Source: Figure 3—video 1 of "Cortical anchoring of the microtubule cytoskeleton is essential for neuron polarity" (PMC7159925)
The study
The authors use living, anaesthetised C. elegans (L4 or young adult) to ask how microtubules are organised in axons and dendrites, and how UNC-33 (CRMP, a putative microtubule-binding protein), UNC-44 (Ankyrin) and UNC-119 are involved. Much of the work is done in the PVD sensory neuron, which has branched dendrites and one axon.

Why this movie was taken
It is part of a set of photobleaching (FRAP) tests of protein mobility. The long isoform UNC-33L, with GFP inserted internally, is expressed mildly in PVD from a single-copy transgene; grey signal is UNC-33L::GFP. Top panel: wild type. Bottom panel: unc-44(hrt2) mutant. The cell body is at the right; the paper describes FRAP in the anterior dendrite and images turned with anterior to the left. A short white line in each panel marks the bleached region and is not a stated scale bar. Bleaching is at 0 s; the clock (min:sec) runs from -00:07 to 02:53, about one frame per second. Scale is not given.

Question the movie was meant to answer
How does UNC-33L::GFP fluorescence behave after bleaching in wild type and in the unc-44 mutant?

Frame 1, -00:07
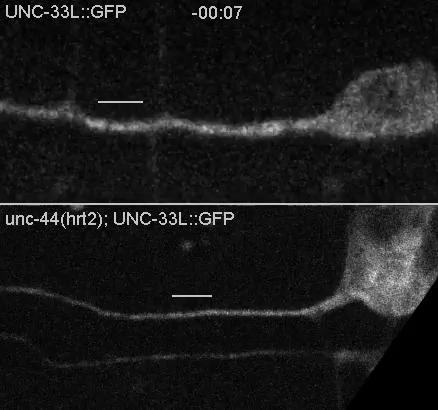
PVD is a sensory neuron whose soma supplies one axon and branched dendrites, each packed with microtubules that must keep a set polarity for motors to sort cargo correctly. UNC-33 (CRMP) probably contacts these microtubules, while UNC-44, a large ankyrin, classically links membrane proteins to the spectrin cortex; in other work both are needed for normal neuronal microtubule organisation. Bleaching a short stretch of anterior dendrite will ask whether UNC-33L is held in place or exchanges freely: tethered protein would leave a lasting gap, mobile protein would refill it from the flanks.

Seven seconds before bleaching, both dendrites are continuously labelled through the marked stretch. In wild type, UNC-33L is concentrated in the dendrite, at least as bright as the soma, in uneven patches, which suggests binding to discrete sites. In the unc-44 mutant, the dendrite is smooth and dimmer than the strongly filled soma, as expected if UNC-33L were largely soluble, though a thinner neurite would also look dimmer. Brightness cannot be compared directly between panels without matched settings. The fainter process running beside the mutant dendrite is also labelled, perhaps the axon or another PVD neurite. Distribution alone cannot establish mobility; the bleach tests that.

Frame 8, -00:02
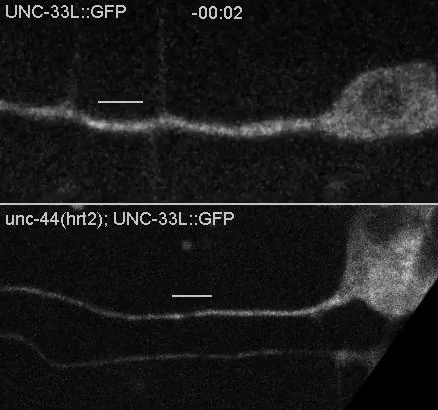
UNC-33L is at steady state in both neurons, with no visible net redistribution in the five seconds before the bleach. That doesn't mean the molecules are still: balanced diffusion or binding and unbinding would look the same. Both dendrites stay continuously labelled through the marked stretch without obvious dimming, so imaging alone is costing little GFP and a later gap can be attributed to the bleach.

The finest grains in the wild-type dendrite change from frame to frame, so my earlier reading of them as discrete binding sites was too strong; only the broader bright stretches persist. Each soma keeps a dimmer central region, probably the nucleus, consistent with a mainly cytoplasmic protein. In wild type, very faint processes meet the dendrite on either side of the marked stretch, probably secondary branches. UNC-33L is much weaker there, perhaps because PVD microtubules are concentrated in the primary dendrite, although thin branches would also look dim.

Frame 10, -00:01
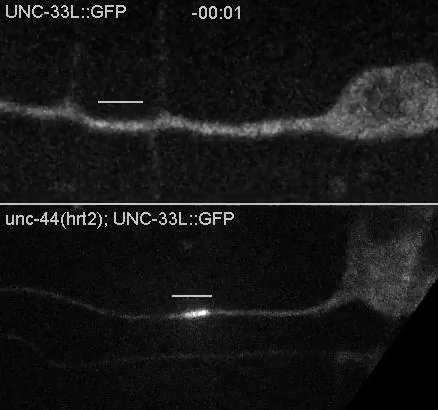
In the unc-44 mutant, the bleach appears to be starting: UNC-33L::GFP under the marker emits intensely, most strongly toward the soma side, as expected when the bleaching laser drives GFP hard before destroying its fluorescence. UNC-33L is unlikely to be accumulating there, because a one-second rise this sharp and this confined to the target would need very rapid transport, and neither flank shows a matching local depletion.

The mutant soma, the rest of its dendrite and the neighbouring neurite all dim together. That probably reflects less imaging light reaching them in this frame, not protein loss, since diffusion from the target could not reach them all equally within a second.

Wild-type UNC-33L keeps its distribution and shows no flash, so this dendrite still appears unbleached. Neither panel yet says anything about mobility; in the mutant, some exchange could already begin during the bleach itself, so its first post-bleach gap may understate how much GFP was destroyed.

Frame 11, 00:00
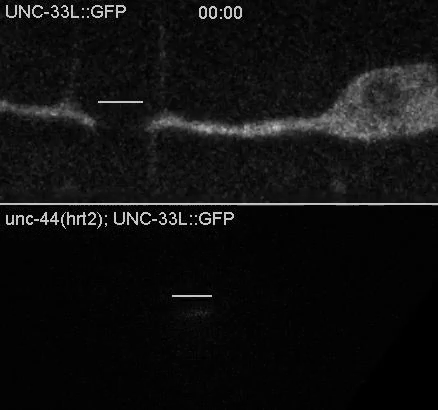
In wild type, the bleach has destroyed the GFP on UNC-33L in the marked stretch of dendrite, leaving signal near background. The protein is presumably still there but dark, so from now on any light in the gap must come from unbleached UNC-33L entering from the flanks. Both flanks keep their brightness and position, with no retraction or beading, so the dendrite was probably bleached rather than cut. The edges are fairly abrupt, so little labelled protein has spread inward so far. That fits slow exchange, but one time point cannot distinguish it from a very brief bleach.

The mutant neuron is almost entirely dark, soma included, and only a faint glow remains at the target. A bleach this local cannot empty a whole cell in a second, so imaging light is probably blocked or off while the laser finishes, which supports my reading of the earlier dimming. The fading glow fits GFP being destroyed there, but the mutant's gap and flanks cannot be judged yet.

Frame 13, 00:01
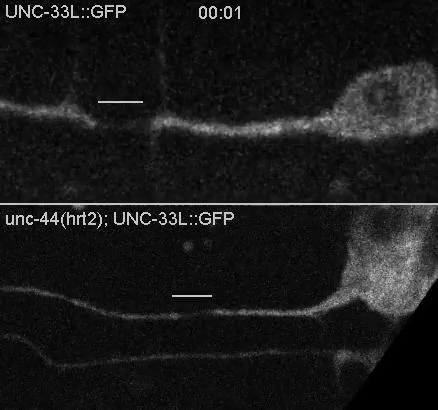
The unc-44 mutant neuron now shows its first readable post-bleach state: UNC-33L::GFP in the target is down to roughly a third of its earlier level, with a dim, continuous thread joining the two flanks. Unbleached protein may already have diffused in during or just after the laser pulse, as expected if little of it is anchored. Incomplete bleaching would look the same, so only further filling will separate them. The soma, dendrite and neighbouring neurite reappear together, confirming that the dark frame was an imaging gap and not protein loss.

In wild type, a very faint signal of about a tenth of the pre-bleach level now spans a stretch that was almost dark a second ago, while both flanks stay bright and end abruptly. A small soluble pool could be entering ahead of a mostly retained one, although GFP can also switch back from a dark state within seconds and mimic a freely diffusing fraction (PMC4169462). The shallower mutant gap hints at faster exchange without UNC-44, though bleach depth may differ between the two neurons.

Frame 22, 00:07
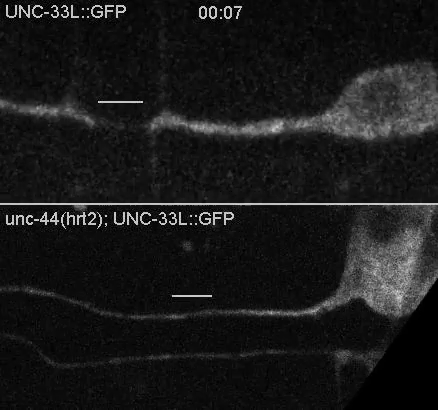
In the unc-44 mutant, UNC-33L is exchanging between the bleached dendrite and its flanks within seconds. The dim stretch brightens from about a third of its pre-bleach level at 1 s to about three fifths by 7 s, and the dendrite just outside it dims to meet it, so the two almost blend. This dimming appears first beside the target and then farther along, while the neighbouring neurite keeps its brightness. Bleached molecules are therefore leaving as unbleached ones enter, which neither incomplete bleaching nor spontaneous GFP recovery would produce. The smooth filling, without bright particles moving in, fits diffusion of a largely soluble pool better than motor-driven delivery.

In wild type, UNC-33L stays put: the gap holds only about an eighth of its earlier signal, hardly more than at 1 s, its edges have not crept inward, and its flanks have not dimmed. Most UNC-33L on the flanks is therefore probably bound to something that releases it slowly.

The contrast suggests that UNC-44 is needed to retain UNC-33L, directly or through a shared scaffold. Gap length and bleach depth differ, so exact rates are not comparable.

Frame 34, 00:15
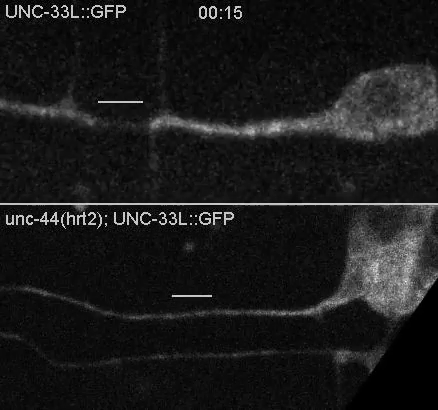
In the unc-44 mutant, UNC-33L has finished most of its exchange: the bleached stretch levels off after about ten seconds, with a time constant of roughly 3 s, and by 15 s is about as bright as the dendrite beside it. That shared level is only about 60-70% of the pre-bleach one, because a thin dendrite holds a limited pool and its flanks have given up labelled protein in exchange for dark molecules. Levelling with the flanks leaves little room for an immobile pool, so most UNC-33L here is probably soluble or bound only briefly. The dendrite nearest the soma has barely dimmed, as expected beside a large reservoir.

In wild type, UNC-33L remains held. The gap keeps its length and sharp borders, and the thin trace across it has settled at about a sixth of the earlier signal, so any freely diffusing fraction must be small. The gap also stays in place relative to the soma and the faint branches beside it. The bleached protein therefore marks a stationary structure: whatever holds UNC-33L shows no visible sliding along the dendrite over these 15 s. That would fit a cortex-anchored complex, although the movie does not show the cortex or microtubules directly.

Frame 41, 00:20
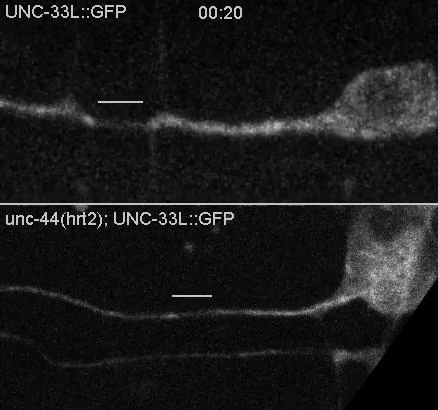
UNC-33L shows no clear net change in the gap of either neuron over these five seconds, and the pause is informative. In the unc-44 mutant, the refilled stretch stays near the level of its flanks, as expected once soluble protein has mixed. A small spot at the anterior end of the target brightens over about four seconds up to 20 s. The same place was already somewhat brighter before the bleach and was clear at 3-4 s, so it is probably a fixed, slightly wider part of the dendrite that varies with focus, not transported cargo.

In wild type, the gap has now stayed open for about twice as long as the mutant needed to refill most of its own. The wild-type gap looks about one and a half times as long and, since diffusion time rises with the square of length, might need about two and a half times as long if both panels share a scale. Protein as mobile as the mutant's should still have restored roughly half the signal by now, whereas only about a sixth is present. Retention remains the better explanation. The thin trace lines up with both flanks, which supports an intact dendrite holding a small mobile pool.

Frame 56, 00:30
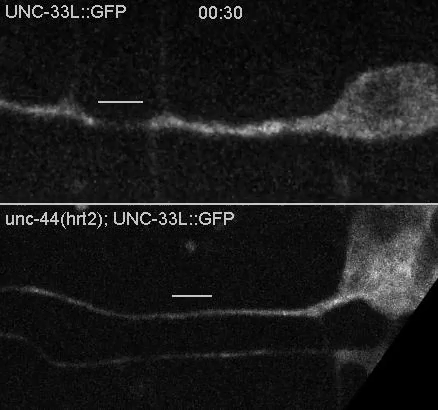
UNC-33L stays essentially unchanged in both neurons over these ten seconds, as expected for a held population in wild type and a mixed, soluble one without UNC-44. In wild type, the gap is still open at 30 s, its borders have neither softened nor moved, and the thin trace across it has stayed at about a sixth of the pre-bleach signal since about 10 s. A small mobile pool that fills within seconds and then stops would look like this; bound UNC-33L probably stays attached for much longer than 30 s.

A bright stretch of wild-type dendrite between the gap and the soma also keeps its place. This unbleached landmark independently supports a stationary scaffold, though molecules could still swap within it.

In the unc-44 mutant, the refilled stretch remains level with its flanks. The bright spot at its anterior end fades within about a second to the mild contrast that place had before bleaching, leaving no sign of local accumulation.

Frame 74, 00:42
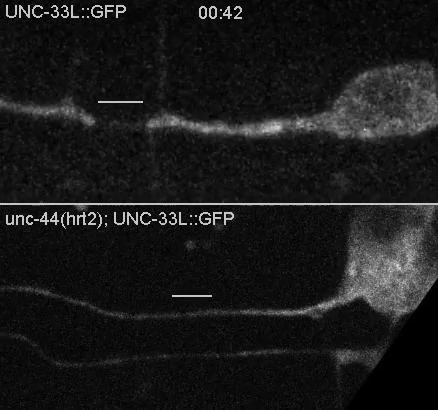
UNC-33L remains held in the wild-type dendrite. At 42 s the gap still has only about a sixth of its earlier signal and its borders are still sharp. Slow unbinding and rebinding would let labelled molecules replace dark ones within the gap without blurring its edges, so the lack of further brightening there argues that most bound UNC-33L has not turned over. The bright stretch toward the soma and the faint branches also keep their places, so the scaffold still shows no net sliding.

In the unc-44 mutant, the refilled stretch stays continuous with its flanks, with no sign of renewed retention. The dendrite on both sides of the target remains dimmed to about 60% of its pre-bleach level, whereas its far anterior part and the part nearest the soma are close to full brightness and the neighbouring neurite has lost only about a tenth. Dimming centred on the target is what the spread of bleached UNC-33L would leave behind; slight focus drift or imaging bleach may add to it, especially in the far anterior dendrite, which dims a little only at the end of this interval.

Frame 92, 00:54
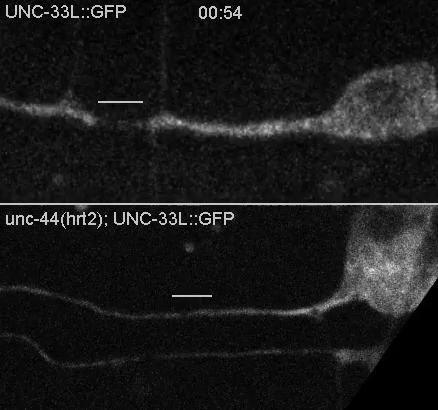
UNC-33L shows no clear net exchange in the wild-type dendrite. At 54 s the gap keeps its length and borders, and the specks along the trace come and go between frames without building up. In the bright stretch toward the soma, the brightest point now lies slightly nearer the gap, by about a seventh of the gap's length, although the gap and its neighbouring branches have not shifted. Bound UNC-33L may be rearranging locally, but a tilt of this thick dendrite through focus could do the same. Nearly a minute without visible refilling strengthens the case for stable binding, although release over several minutes remains possible.

In the unc-44 mutant, the refilled stretch stays level with its flanks, as expected for a mixed, mostly mobile pool. The far anterior dendrite dims while the bend of the neighbouring neurite brightens, and the soma's outline and dim, probably nuclear, region shift slightly. Opposite changes in two neurites indicate focus or tissue drift. The dendrite's total loss also now exceeds what the bleach removed, so drift must account for part of the dimming from here on.

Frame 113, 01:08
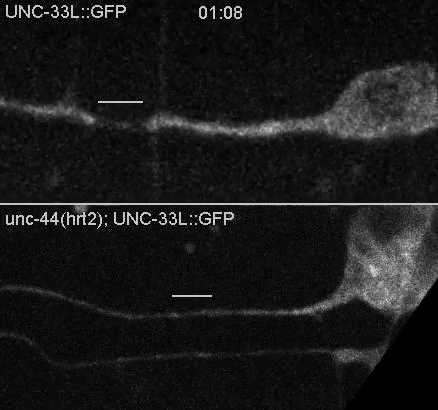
UNC-33L is still held in the wild-type dendrite. At 68 s the gap keeps its length and abrupt ends, and although the trace across it shows a few specks now, similar specks have come and gone between frames without accumulating. The bright stretch toward the soma is distinct, with its brightest point still slightly nearer the gap than at the start, so that small change has lasted; its brightness shows no net release.

In the unc-44 mutant, the refilled stretch remains level with its flanks. In the soma, UNC-33L's patchy cytoplasmic pattern rearranges over seconds: bright patches between the probable nucleus and the dendrite base shift and fade, and by 68 s a brighter streak lies beside dimmer pockets. These pockets are probably organelles excluding a soluble protein, moving or passing through the focal plane. The streak is too recent to call a new assembly. The dendrite between the target and the soma also dims further, now over more of that length, while the soma keeps its overall brightness. With so much signal missing, slight focus drift remains likelier than net export.

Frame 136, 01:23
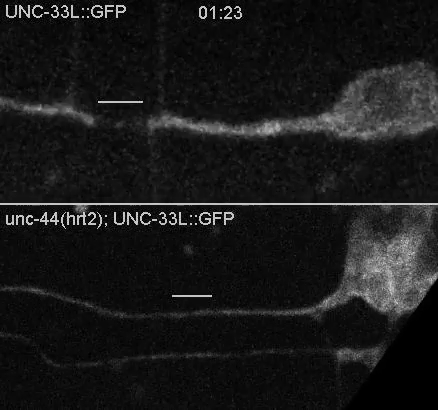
UNC-33L still shows no clear net exchange in the wild-type dendrite: at 83 s the gap remains mostly empty between abrupt ends that have not moved, and the specks along it still come and go without accumulating. The gap has now outlasted the mutant's main recovery phase about eightfold, so most of the bound protein probably stays attached for well over a minute.

In the unc-44 mutant, the refilled stretch stays level with its flanks. The soma's bright streak was gone within about two seconds, so it was not a lasting assembly. A thin line then runs toward the soma's lower edge at about 73-76 s, blurs, and is clear again in nearly the same place by 83 s. It is probably cytoplasm squeezed between organelles that exclude UNC-33L, though UNC-33L along a microtubule bundle is also possible: in other work the PVD soma contains spindle-like microtubule bundles organised by UNC-33 (PMC7904166). The dendrite base becomes dimmer, narrower and more angular, above a rounded dark space with a faint edge. Nearby tissue shifting or passing through focus explains this better than dendrite remodelling, since the bleached stretch stays in place.

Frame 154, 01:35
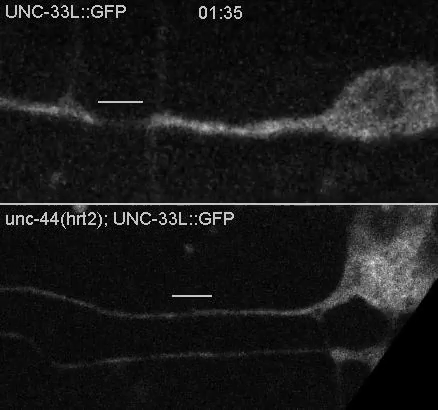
UNC-33L remains held in the wild-type dendrite, with no clear net exchange by 95 s. The trace across the gap looks a little more like a continuous thread now, but it still averages about a sixth of the pre-bleach signal and the abrupt ends have not moved. A thread lined up with both flanks again supports an intact dendrite holding a small, fast-filling pool, not slow release from the bound one; simple failure to bleach is unlikely, since the stretch was almost dark at 0 s.

In the unc-44 mutant, the bleached stretch stays level with its flanks, while the soma's cytoplasm keeps rearranging. The line near its lower edge stays clear until about 87 s, then breaks up, having been visible on and off for about 15 s. A broader bright patch then lies nearer the dendrite base, and the dark pockets become less distinct. This turnover fits soluble UNC-33L filling space between shifting organelles better than a stable filament, though a microtubule bundle moving through focus is not excluded. Drift probably contributes: the neighbouring neurite also fades at its bend, without a matching loss in the bleached dendrite.

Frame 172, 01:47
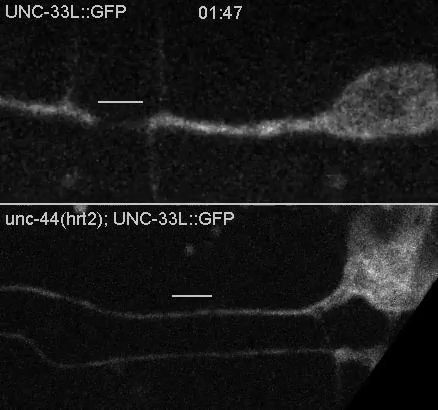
UNC-33L still shows no clear net exchange in wild type. At 107 s the gap has the same abrupt ends, and the trace across it is fainter than at 95 s, so its slightly more continuous look then was flicker, not recovery. The bright stretch toward the soma stays where it was, and the faint process crossing the dendrite near the gap's soma-side end is clearer now, probably because it lies nearer the focal plane. The scaffold holding UNC-33L therefore still shows no net sliding.

In the unc-44 mutant, the bleached stretch stays level with its flanks. The neighbouring neurite is visible again around its bend, which supports focus drift over loss of UNC-33L there. In the soma, a diagonal bright streak is clear for a few seconds around 101–103 s, then blurs into a patchier pattern, again fitting soluble protein between shifting organelles rather than a lasting assembly.

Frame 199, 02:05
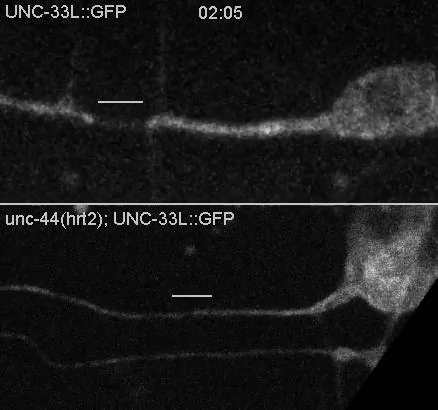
UNC-33L remains held in the wild-type dendrite. At 125 s the gap's ends are still abrupt and in place, and the specks along it are a little clearer than at 107 s but within earlier flicker. The gap has now lasted about twelve times the mutant's main recovery, so bound UNC-33L probably releases over minutes or longer.

In the unc-44 mutant, the bleached stretch stays level with its flanks. The soma's cytoplasm keeps rearranging: UNC-33L signal gathers into a compact bright spot around 119-122 s, with a smaller one nearer the lower edge, then spreads into a broader patch by 125 s, while a dark pocket appears near the dendrite base. This again fits soluble protein between shifting organelles, with some focus drift, better than a stable assembly.

Two thin labelled processes now show clearly, one from the soma's lower edge and one from the dendrite base. Both run down to a bright junction on the neighbouring neurite, from which another process continues away from the soma. Faint traces of both were present earlier, so they have come into better focus and have not just grown. That neurite therefore probably belongs to this PVD, with the process leading away perhaps its axon, though overlap cannot be excluded.

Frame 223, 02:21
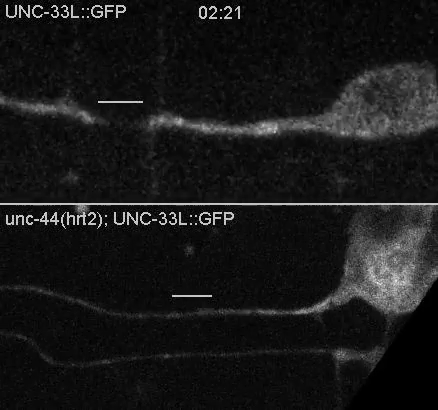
UNC-33L remains held in the wild-type dendrite. At 141 s the gap is still mostly empty and its ends have not moved. The anterior end tapers faintly into it in the latest frame, but a single-frame change this small is within earlier flicker and does not show release. The brightest point toward the soma also stays in place over this interval, so neither binding nor scaffold position has clearly changed.

In the unc-44 mutant, the bleached stretch remains level with its flanks. In the soma, a bright spot beside the dark pocket near the dendrite base sharpens at about 128 s, then disperses as the pocket blurs, again fitting soluble UNC-33L between shifting organelles.

The thin processes from the soma and dendrite base are fainter in single frames but keep the same course, still enclosing the rounded dark space and reaching the junction on the neighbouring neurite. Their persistence favours real processes of this neuron, perhaps pressed around a neighbouring structure, over a passing edge effect.

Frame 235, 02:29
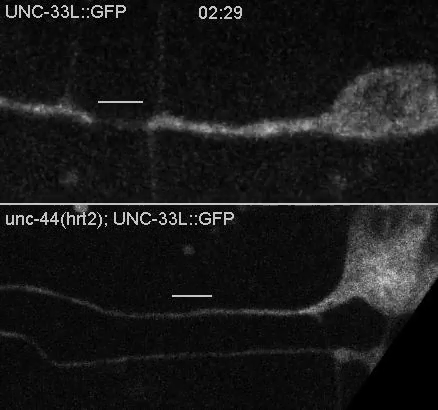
UNC-33L is still held in the wild-type dendrite, with no clear net exchange by 149 s. The thread across the gap is somewhat clearer now, but it was barely visible a second or two earlier, so this is not recovery. The faint taper at the anterior end at 141 s did not last or extend, confirming it was flicker. The faint branches flanking the gap keep their positions along the dendrite, again showing no net sliding of whatever retains UNC-33L.

In the unc-44 mutant, the bleached stretch remains level with its flanks, as expected for a mixed, mobile pool. In the soma, signal briefly outlines a ring-like patch around 142 s, becomes more even over the next few seconds, then is brightest closer to the soma's lower edge by 149 s. Soluble UNC-33L around a shifting organelle would probably look like this, though focus drift could contribute. The thin processes below the soma and dendrite base are weak in any one frame but still run to the neighbouring neurite, as before.

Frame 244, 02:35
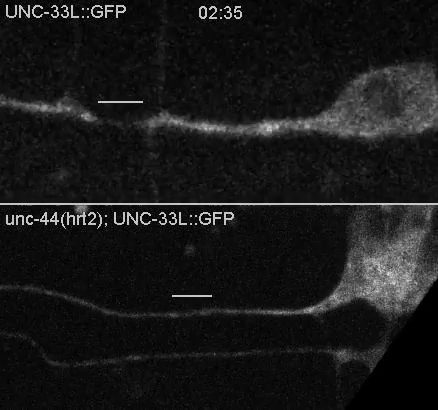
UNC-33L shows no clear net exchange in wild type and remains mixed in the unc-44 mutant, so the contrast has now held for more than two and a half minutes. At 155 s the wild-type gap is still nearly empty, and the faint thread and slight taper at its anterior end stay within earlier flicker. The bright stretch toward the soma keeps its place. The dim, probably nuclear, region of the wild-type soma looks more sharply defined while the faint branches beside the gap dim, which fits a small focus change better than UNC-33L leaving either compartment.

In the mutant, the bleached stretch stays level with its flanks. The soma's brightest cytoplasm broadens from near its lower edge toward the probable nucleus, without any lasting structure forming. This again fits soluble UNC-33L between shifting organelles, with focus drift contributing.

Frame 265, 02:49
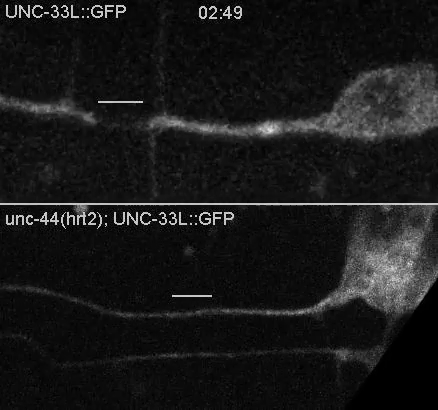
UNC-33L remains held in the wild-type dendrite, with no clear net exchange by 169 s. The trace across the gap is again very faint and its ends are still abrupt, so the faint thread and taper at 155 s were not the start of recovery. The faint branches beside the gap are visible again at the same positions, which supports focus change over loss of UNC-33L from them. The bright stretch toward the soma is now more compact than at the start: its brightest part is about a fifth stronger, while the dendrite just on its gap side has lost about a quarter. This built up over more than a minute, so it is not one-frame flicker, but a slow tilt through focus could produce it as well as local rearrangement of bound UNC-33L.

In the unc-44 mutant, the bleached stretch stays roughly level with its anterior flank, while the dendrite between it and the soma brightens again. Such a return fits focus drift, perhaps with some supply from the soma. The soma's patches keep shifting without a lasting structure, and the neighbouring neurite fades at its bend as it has before, so drift continues.

The wild-type gap has now lasted roughly seventeen times the mutant's main recovery. That supports UNC-44-dependent retention of UNC-33L, though one neuron per genotype cannot show how consistent this is, or whether UNC-44 binds UNC-33L directly.

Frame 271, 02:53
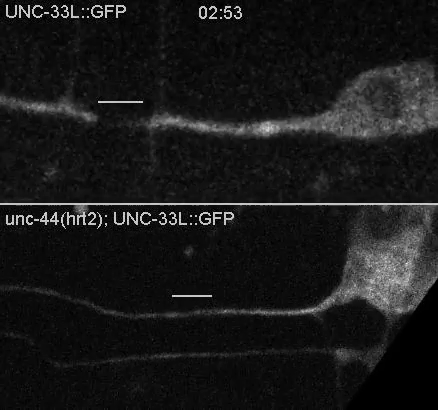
UNC-33L ends the recording still held in the wild-type dendrite and mixed in the unc-44 mutant. At 173 s the wild-type gap has about a seventh of its earlier signal, no more than at 10 s, between abrupt, unmoved ends, so most bound UNC-33L probably stays attached for at least several minutes. The bright stretch toward the soma stays compact on average despite small frame-to-frame changes in its outline.

In the mutant, the bleached stretch stays roughly level with its anterior flank, at about half to two thirds of its pre-bleach brightness. The soma's brightest cytoplasm becomes a broad, more even patch below the dim, probably nuclear, region, with no lasting assembly. The dark space beneath the dendrite base looks rounder, with a thin labelled process on its soma side running down to the neighbouring neurite. This process has kept its course for much of the recording, so it probably joins that neurite to the soma, although overlap or a margin pressed around a neighbouring structure cannot be excluded.

Without UNC-44, then, UNC-33L still enters the dendrite but is not retained there. The movie does not show what it binds, or how its loss of retention affects microtubules.

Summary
PVD's wild-type dendrite holds UNC-33L in place, and this retention is lost in the unc-44 mutant. Before bleaching (-7 to -1 s), UNC-33L is at least as bright in the wild-type dendrite as in its soma, whereas the mutant soma is much brighter than its thin dendrite. At 0 s, bleaching darkens GFP in a short stretch of wild-type dendrite without visibly damaging the flanks. Imaging of the mutant is interrupted at that moment, and its partial gap becomes readable at 1 s.

The mutant gap largely refills by 7 s and matches its flanks by 15 s, at about 60-70% of the pre-bleach level, because the flanks dim as the gap fills. Labelled and bleached UNC-33L are therefore trading places, as expected for diffusion in a mostly soluble pool. The wild-type gap regains only about a sixth of its signal, within about ten seconds, and then stops; its ends stay abrupt and unmoved to 173 s. Most UNC-33L there is probably bound to a stationary structure. UNC-44 (Ankyrin) may provide or organise that anchor. Other work on PVD describes UNC-33 on microtubules linked through UNC-119 to UNC-44 at the cell cortex (PMC7904166, reviewing earlier results). Later dimming of the mutant dendrite and shifting somatic texture mostly fit focus drift and organelle movement.

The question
The movie clearly answers the question for these two neurons. In wild type, UNC-33L::GFP shows only a small early return: from almost dark at 0 s to about an eighth of the pre-bleach signal over the next few seconds and a sixth by 10-30 s, with no further rise to 173 s and no dimming of the soma-side flank beyond about 5%. In the unc-44 mutant, the stretch rises from about a third at 1 s to three fifths by 7 s, with a time constant of about 3 s, and levels with its dimmed flanks by 15 s. UNC-33L is therefore largely immobile in wild type and largely mobile without UNC-44.

Exact rates and mobile fractions are not established. The wild-type gap is about one and a half times as long as the mutant's on screen, initial depth differs, the mutant's earliest recovery is hidden, and only one neuron per genotype is shown. The small early wild-type return could be a soluble pool or reversible switching of GFP (PMC4169462). Direct binding to UNC-44 is not tested.

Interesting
1. The wild-type gap neither slides nor blurs for 173 s, although a bright stretch nearer the soma slowly becomes more compact from about 50 s. The anchor could be a cortical complex, perhaps one that also holds microtubules. I am confident the gap is stationary on this timescale, but not about the anchor's identity or whether the compaction is more than a tilt through focus. Longer FRAP, with bleached marks on tubulin and spectrin in the same dendrite and a volume marker, would show whether they stay in register.

2. UNC-33L favours the dendrite over the soma in wild type but not in the mutant. Retention may therefore concentrate it in the dendrite. I am moderately sure, since this within-cell comparison avoids differing settings, but dendrite thickness and focus still matter. Ratios to a soluble volume marker across many animals, plus FRAP in the soma, would test it.

3. In the mutant, thin labelled processes from the soma and the dendrite base reach the neighbouring neurite, so that neurite is probably part of the same PVD. It might be an extra or misplaced process in unc-44, but overlap with another cell is possible and one neuron cannot show a defect. A membrane marker and image stacks across many animals would settle it.

